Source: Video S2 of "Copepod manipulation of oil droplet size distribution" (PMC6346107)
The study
The authors made oil droplets of nearly uniform size (about 16 µm across) from non-toxic paraffin oil and the surfactant Tween 80, using a microfluidic device. They kept them for 24 h in filtered seawater, without food, with 0, 2, 4 or 6 adult females of the copepod Paracartia grani, then measured droplet sizes.

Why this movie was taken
The main text does not describe it. It appears to be a close-up fluorescence view of one animal, probably a copepod, with oil droplets; species, stage and whether it is tethered, free or alive are not stated. The meaning of the green and orange colours is not given; the round green spots may be dyed droplets, but this is unsure. Single panel, labelled 'Strickler Lab'. The printed clock runs from 00:00.000 to 00:55.266, read as about 55 s; about 64 of 191 frames are distinct. Printed scale bar 20 µm; the body looks small by this bar for an adult copepod, so treat sizes with caution.

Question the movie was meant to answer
What, if anything, happens between the animal and the droplets near it?

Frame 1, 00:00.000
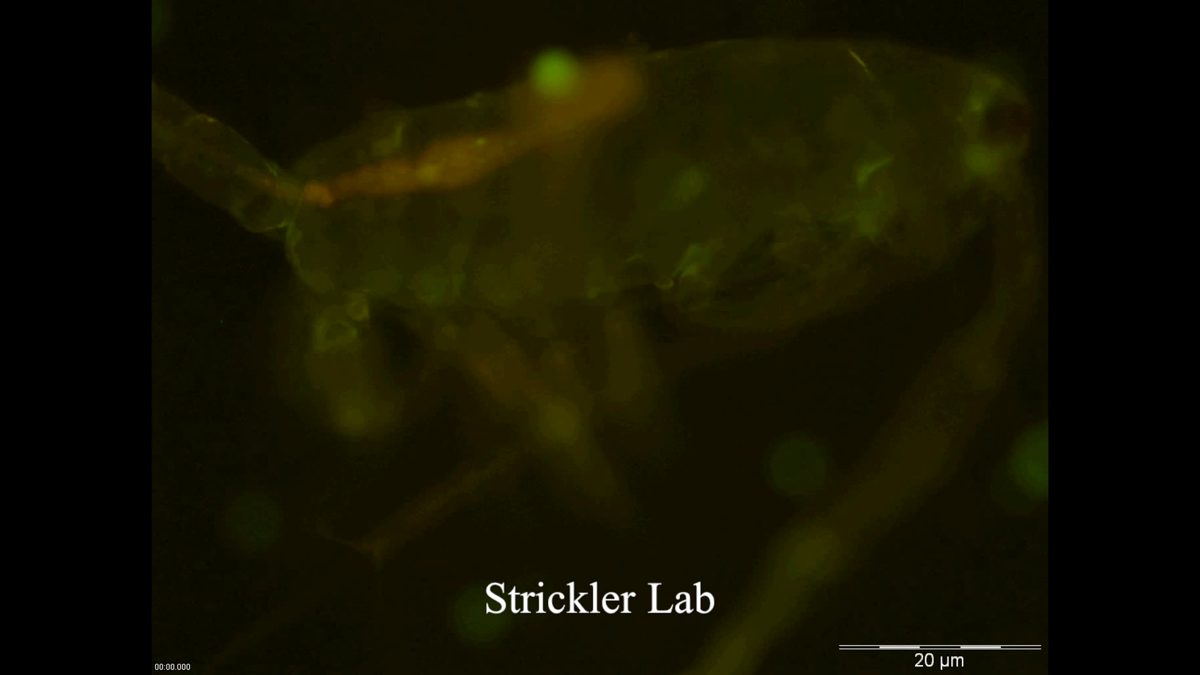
The animal appears to be a copepod seen from the side: a dark spot, probably the naupliar eye, marks the head, an antennule trails from it, the mouthparts fold beneath the front of the body, swimming legs hang behind them, and the narrow urosome joins the rear of the prosome. In copepods generally, the feeding appendages beat to draw in water, sense and handle particles, and pass accepted ones to the mouth. Muscular contractions then move food along a dorsal midgut and through the hindgut to the anus, near the end of the urosome.

The tapering, strongly fluorescent tube running dorsally to the urosome joint fits this gut; its glow may come from food pigments, the gut wall or a dye, and an oviduct is a less likely alternative. Blurred round bodies in the water are probably dyed oil droplets. The experiment asks whether the animal captures, swallows, breaks up or merely touches them.

At this moment the gut is narrow toward the rear and wider ahead, with small brighter inclusions that could be contents. One bright droplet-like body overlaps the dorsal edge beside the gut, but this projection cannot show whether it lies inside, on or outside the animal. Neither ingestion nor gut movement can be judged from a single frame.

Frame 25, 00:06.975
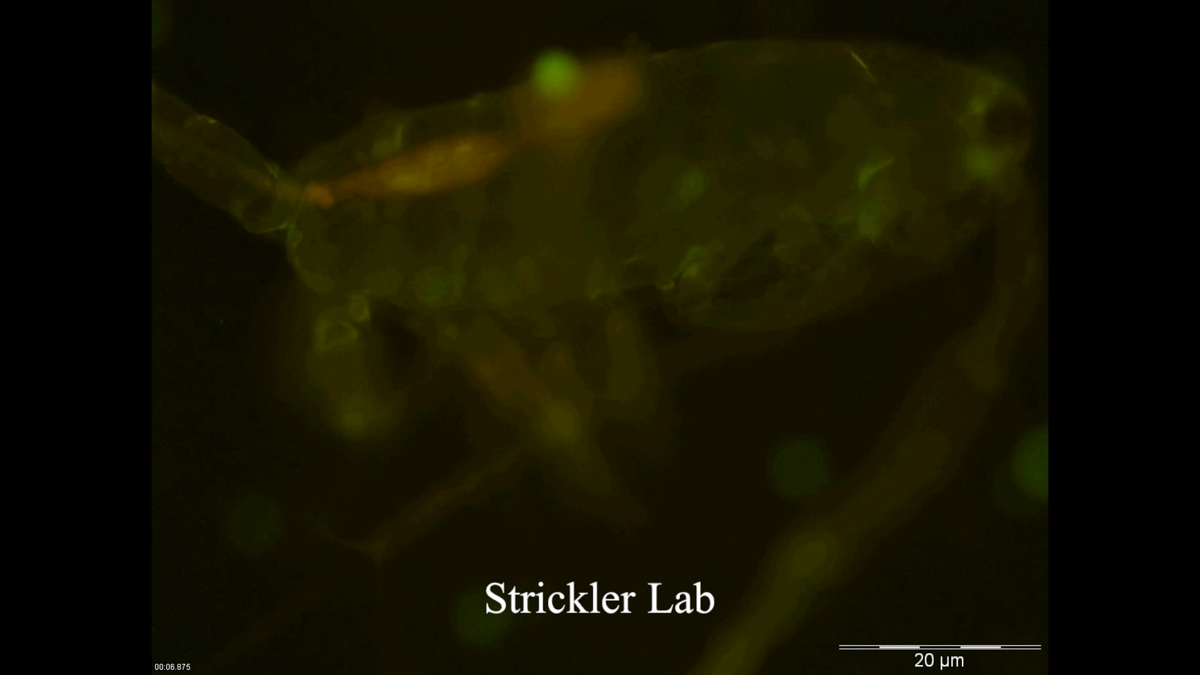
The animal is alive and its gut is working: the fluorescent tube changes shape while the body outline, legs and mouthparts stay almost still, so the movement is internal. In the first second or two, the hind section fills out into a spindle, the link to the wider gut ahead fades to a faint neck, and a bright inclusion shifts toward the urosome, where it rests until about 4 s.

Between 5 and 6 s the gut squeezes the other way. The tube just ahead of the urosome joint narrows sharply, the spindle shortens and plumps, and the inclusion is carried back headward over most of the distance it had lost. By about 7 s the tube has refilled and the inclusion is slipping rearward again. This fits circular muscle closing behind the contents and then relaxing, so the first full stroke is headward and reversible, not a rearward wave leading to defecation. The neck ahead could look fainter partly through focus.

The droplet-like body at the dorsal edge does not follow the gut's movement, which makes a place inside the moving section less likely. No capture or swallowing is visible.

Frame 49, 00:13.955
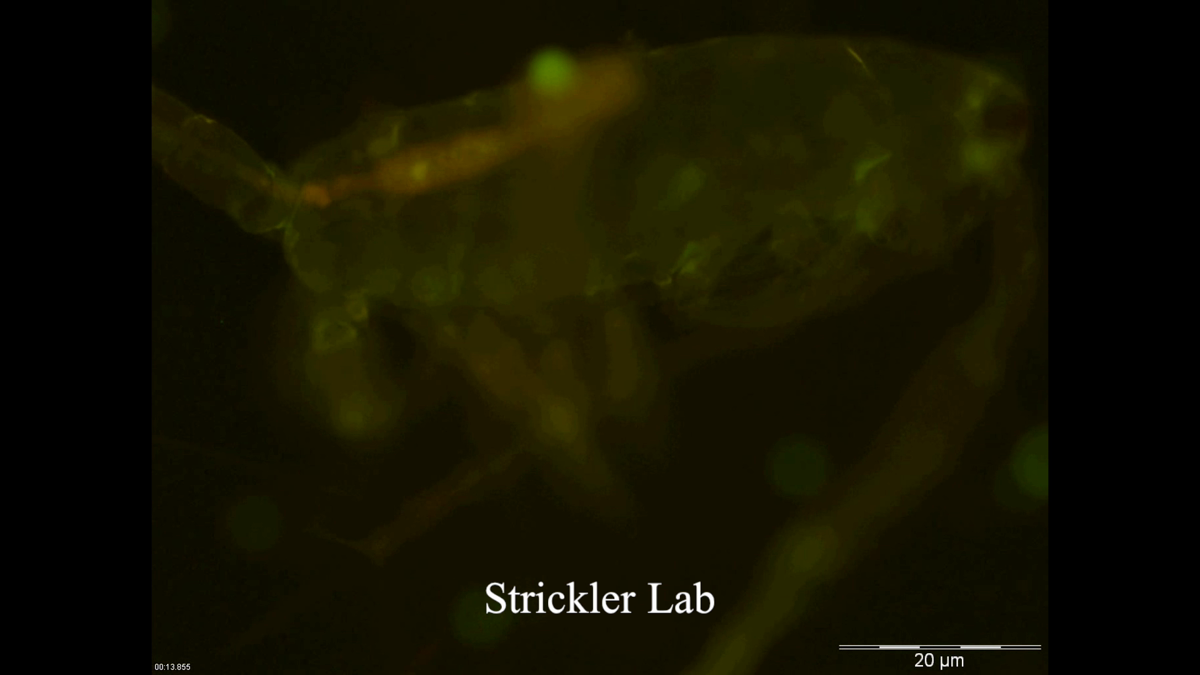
The gut makes two headward strokes without passing its contents on. The bright inclusion first slides rearward until about 8.6 s. By 10.3 s the tube ahead of the urosome joint has narrowed, the hind section has shortened into a plump spindle, and the inclusion has been carried headward. The spindle lengthens and the inclusion slips back by about 11 s. At 12–13 s shallow constrictions divide the tube into two or three bulges, and by 14 s the inclusion has again moved headward, well ahead of where the interval began, with the rear tube narrow once more.

Meanwhile the neck ahead refills, so the hind section rejoins the wider gut. Several constrictions at once, with contents sent both ways, suggest circular muscle is mixing the meal, probably as digestive churning, though focus could affect the neck's apparent width. In another copepod, gut contents also moved by peristaltic contractions and forward and backward movements (PMC6603195). Nothing is seen leaving through the urosome.

From about 9.5 to 11 s a second small animal with bright internal masses lies beyond the legs, and thin appendages, probably its own, cross nearby until about 13 s. The first animal's body shifts slightly as the visitor arrives and leaves, perhaps through stirred water. The masses may be gut contents, but cannot be identified as oil. The nearby droplets barely move, so they may be resting on a surface. The dorsal droplet stays at the body edge, and no capture is visible.

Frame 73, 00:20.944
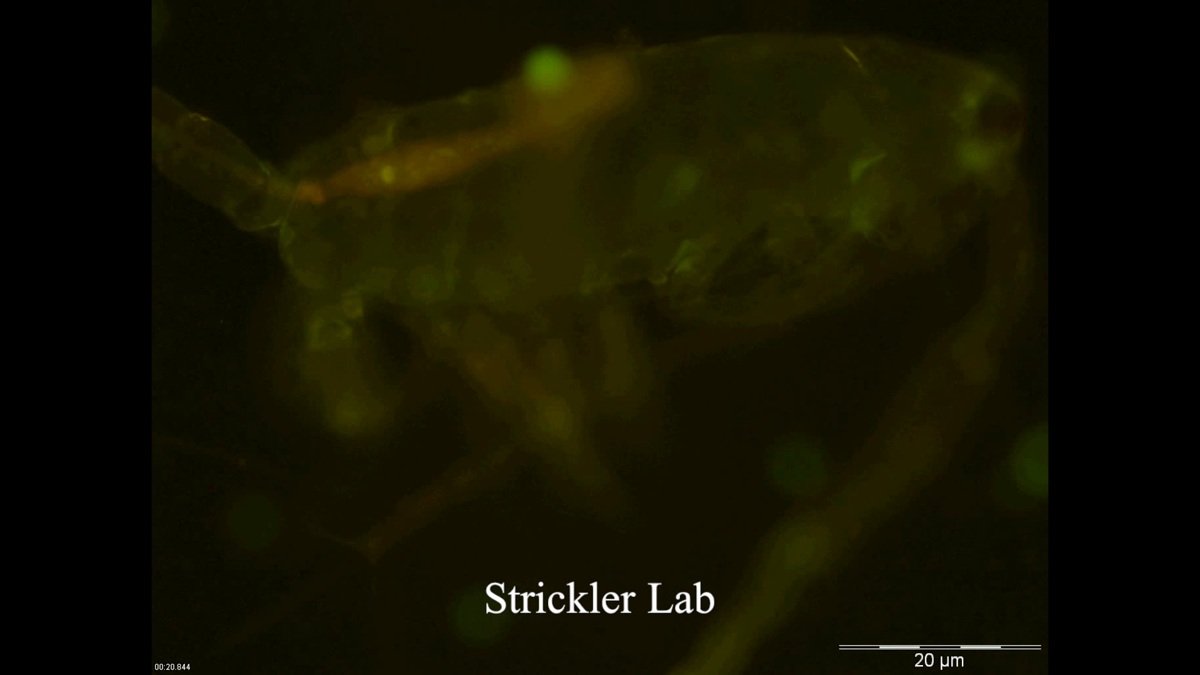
The gut begins another squeeze, again pushing its contents rearward without visibly expelling them. Over the first three seconds or so, the bright inclusion moves toward the urosome, quickly at first, then stalls. A shallow constriction briefly divides the hind section into two bulges. By about 17 s, the contents of the front bulge have moved back to join the rear one in a single spindle, and the gut ahead has thinned again. This order fits circular muscle closing behind the contents, pushing them into a relaxed section. The narrow end at the urosome joint does not visibly widen, so it probably holds them back. Return of the earlier spindle-and-neck state supports repeated back-and-forth mixing.

As the animal's body shifts very slightly, the droplet at its dorsal edge seems to move with it, while droplets in the water stay put. That hints the droplet is attached to the animal, though the shift is tiny and contact cannot be proved. No capture is visible, and the inclusion cannot be identified as oil.

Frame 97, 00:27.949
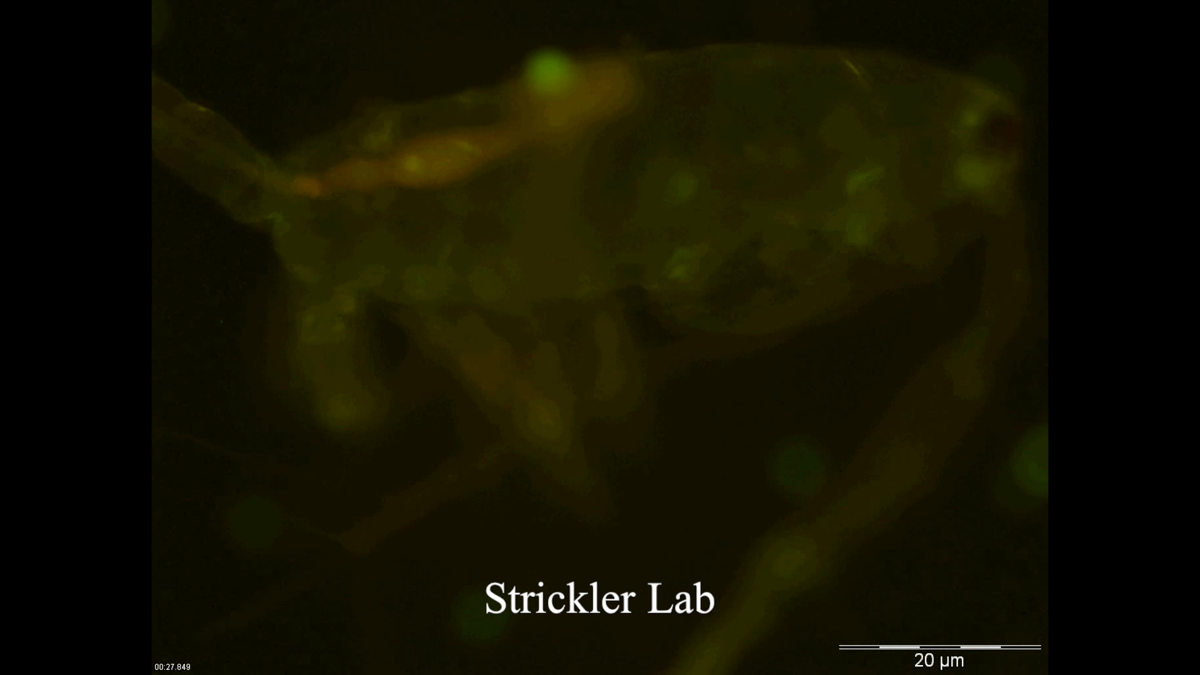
The gut pauses, then reverses, driving its contents back toward the head. From about 21 to 26 s the bright inclusion stays near the urosome joint, with only small shifts, while the hind section alternates between a plumper and a slimmer spindle. In the next two seconds the inclusion jumps headward. The gut behind it narrows to a neck, leaving a small residual bulge beside the joint. A constriction behind the contents would push them forward, so this fits a reversed (antiperistaltic) squeeze by circular muscle, as reported in other copepods, and supports mixing over defecation. Nothing visibly passes into the urosome.

The animal also tilts slightly, its head dipping and its rear rising. The inclusion's shift relative to the joint is too large for the tilt alone, although a focus change may exaggerate the neck. The dorsal droplet lies near the pivot, where little movement is expected, so this tilt cannot test attachment. The surrounding droplets stay put, and no capture is visible.

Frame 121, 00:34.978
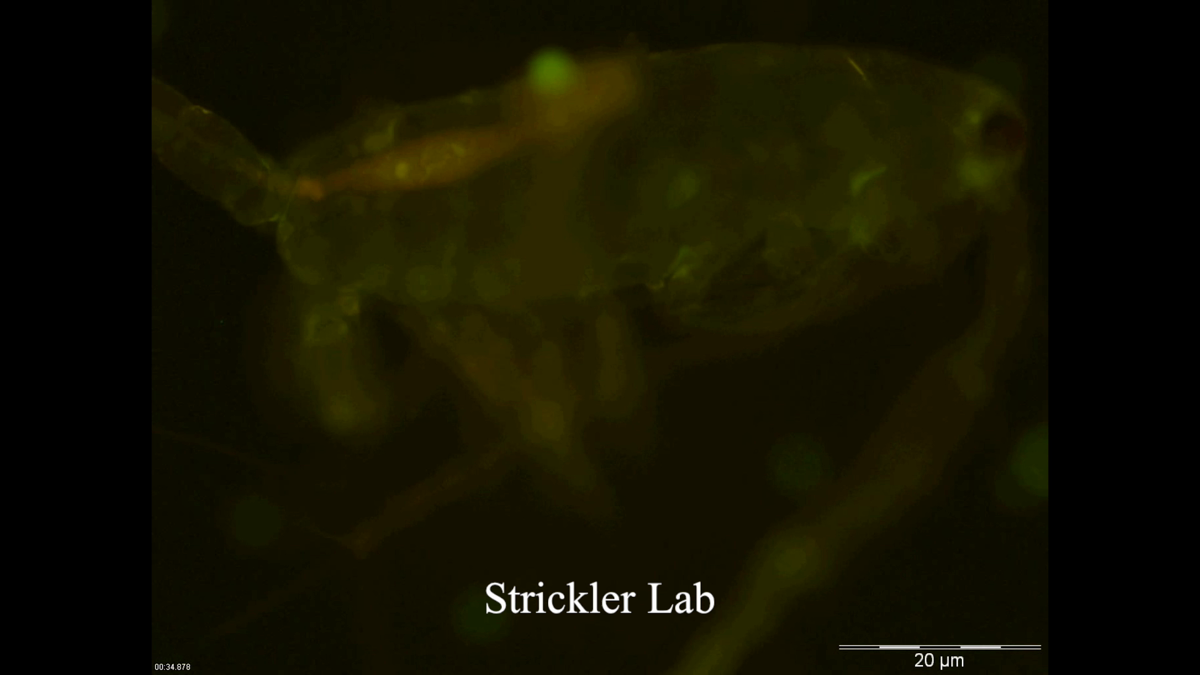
The gut has settled into a short back-and-forth rhythm. The bright inclusion is carried headward until about 29.5 s, returns toward the urosome by about 31 s, is pushed forward again near 33 s, and is back by 35 s, slightly rearward of where it began. On each headward stroke the hind section becomes plumper, the tube behind it narrows, and the inclusion moves closer to the streak-like contents ahead of it. On each return the spindle lengthens and they spread apart again. This fits circular muscle closing behind the contents, perhaps with lengthwise shortening, then relaxing. The inclusion's spacing from its neighbours changes, so the gut is deforming its contents and not just drifting through focus.

The small residual bulge behind has merged into the spindle. The bright knob at the urosome joint stays narrow, so there is again mixing without visible expulsion.

The mouthparts look sharper, probably from a slight focus change, and no feeding stroke is evident. The dorsal droplet stays at the body edge, and no droplet is captured.

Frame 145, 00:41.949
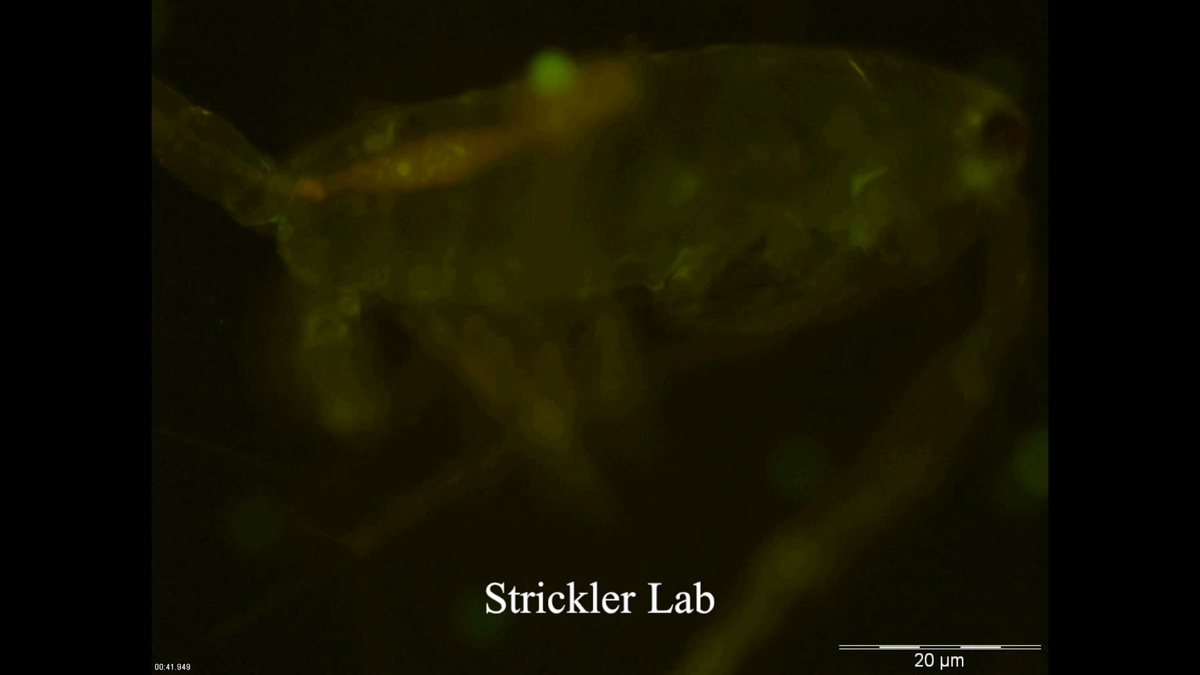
The gut falls nearly quiet, with only one weak squeeze replacing the stronger strokes of the previous interval. Until about 38 s the bright inclusion barely moves and the hind section keeps its long spindle shape. By about 39 s the inclusion has edged headward, closing on the streaky contents ahead of it. It holds there about a second, then slips most of the way back by 42 s. The surrounding body and joint stay still, so this small movement is internal. The streaks also look rearranged, which fits gentle stirring, although slight refocusing could add to that.

The circular muscle has probably relaxed between bouts, as a rhythm that starts and stops would predict. The contents remain in the hind section and the narrow knob at the urosome joint does not open, so retention with mixing remains the better reading than defecation.

The dorsal droplet keeps its size and place, and the other droplets stay put. No feeding stroke, capture or droplet break-up is visible.

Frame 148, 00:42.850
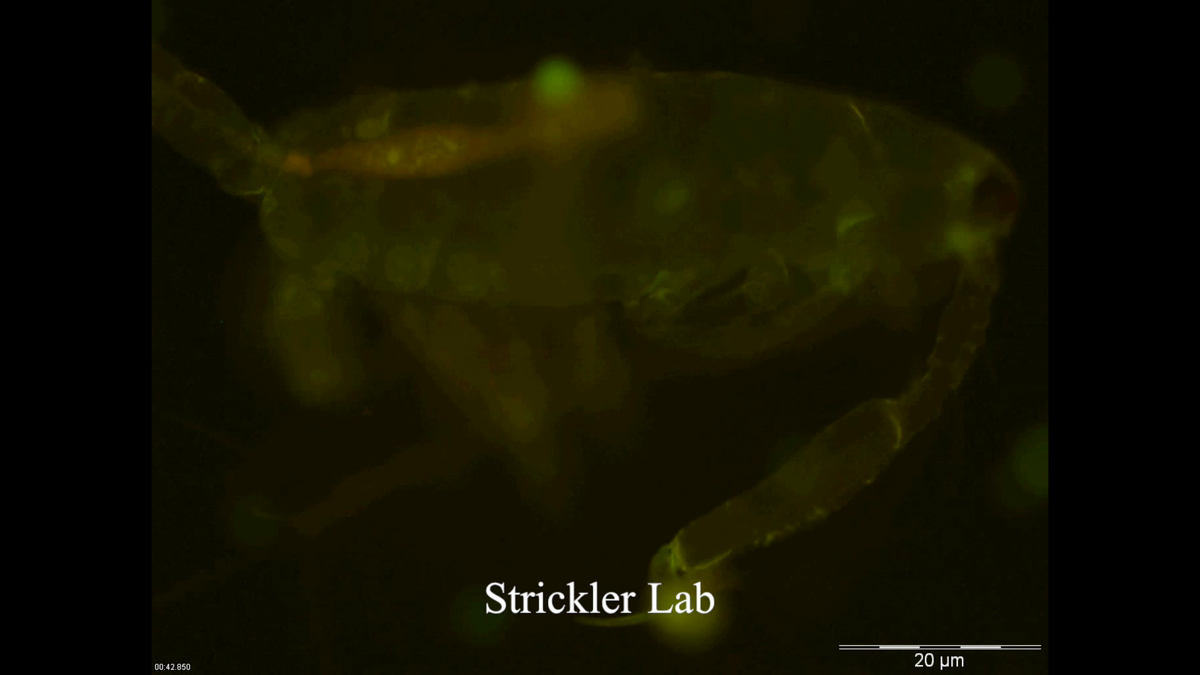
The animal makes its largest movement so far: within a second the head dips, the rear rises, and the antennule comes into sharp view, sharply folded at an outer joint. The limb is slender near the head, swells abruptly in its middle part and then narrows to this hinge, which resembles the bent (geniculate) antennule of a male copepod. In one Acartia species the male's right antennule has such a hinge (PMC6901615). The animal may therefore be a male, although one view cannot settle its sex or species. The fold probably reflects the limb's own muscles, helped in appearance by the body's tilt and a change in depth. The legs mostly ride with the body, so this looks like an adjustment of posture, not an escape kick.

The gut is carried along passively: the bright inclusion keeps its distance from the urosome joint, so there is no new squeeze.

The dorsal droplet shifts slightly, in the direction expected for a point fixed to the body, while droplets in the water stay put and the head uncovers one. This strengthens the case for attachment, modestly, because the droplet sits near the pivot. A round glow lies just beyond the hinge, with a thin bristle projecting from it, so it is probably the outer limb pointing along the line of sight. Contact with oil cannot be claimed.

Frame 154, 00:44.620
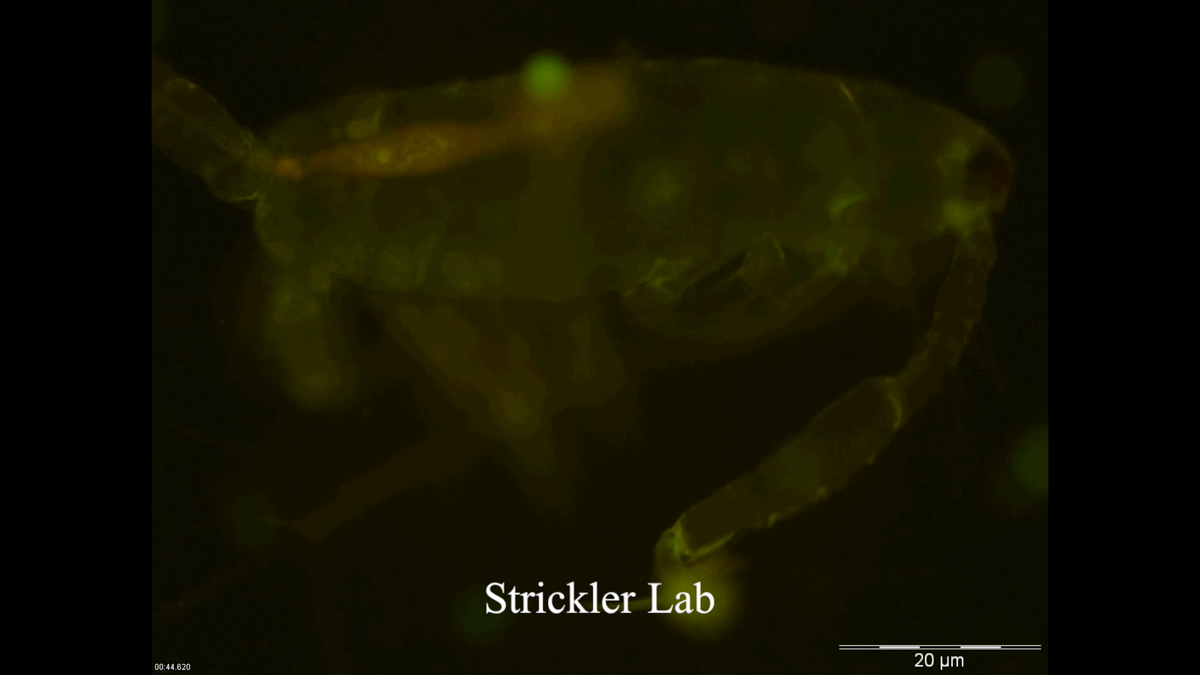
The animal partly reverses its earlier lean: mostly after about 43.7 s, the head rises, the urosome joint drops and the whole body slides slightly tailward. The bent antennule lifts somewhat more than body tilt predicts, so its muscles are probably still adjusting the limb. There is no clear leg stroke or feeding beat.

The gut is again carried passively. The inclusion and the knob at the urosome joint move together, and the spindle keeps its form, so the pause between squeezes continues.

The dorsal droplet moves tailward by almost exactly what a point fixed to the body would, while droplets in the water stay put. Because the whole body slides, this tests attachment better than the earlier tilts, and makes adhesion to the body surface the most likely explanation. The glowing body by the antennule's end also follows the limb, so it is either part of the limb or something stuck to it, not a free droplet. Nothing is swallowed or broken up.

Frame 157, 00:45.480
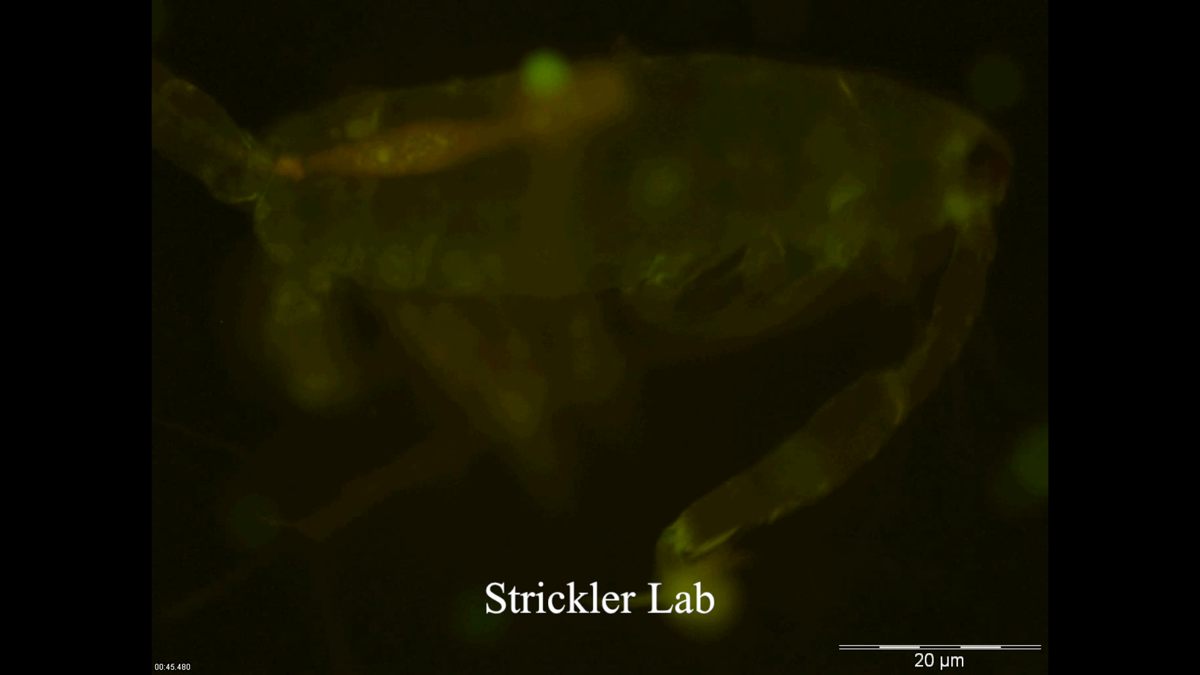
The animal makes one more small adjustment of posture, weaker than the last two. The dorsal edge and the mouthpart region lift slightly while the urosome joint stays almost still. The antennule's fine bristles and the mouthpart edges lose sharpness, which suggests that the front of the body also rolled or moved a little in depth, though refocusing could do the same. The antennule stays folded at its outer hinge, its joints rising only slightly, so no new limb stroke, leg kick or feeding beat is evident.

The gut remains quiet: the inclusion, spindle and joint knob keep nearly the same spacing, so contents are still held between squeezes.

The dorsal droplet rises slightly with the body edge while droplets in the water stay put, modestly supporting adhesion. The round glow beyond the hinge barely moves as the hinge lifts, a difference small enough for blur, so it can still be the outer limb pointing along the line of sight. No droplet is captured or broken up.

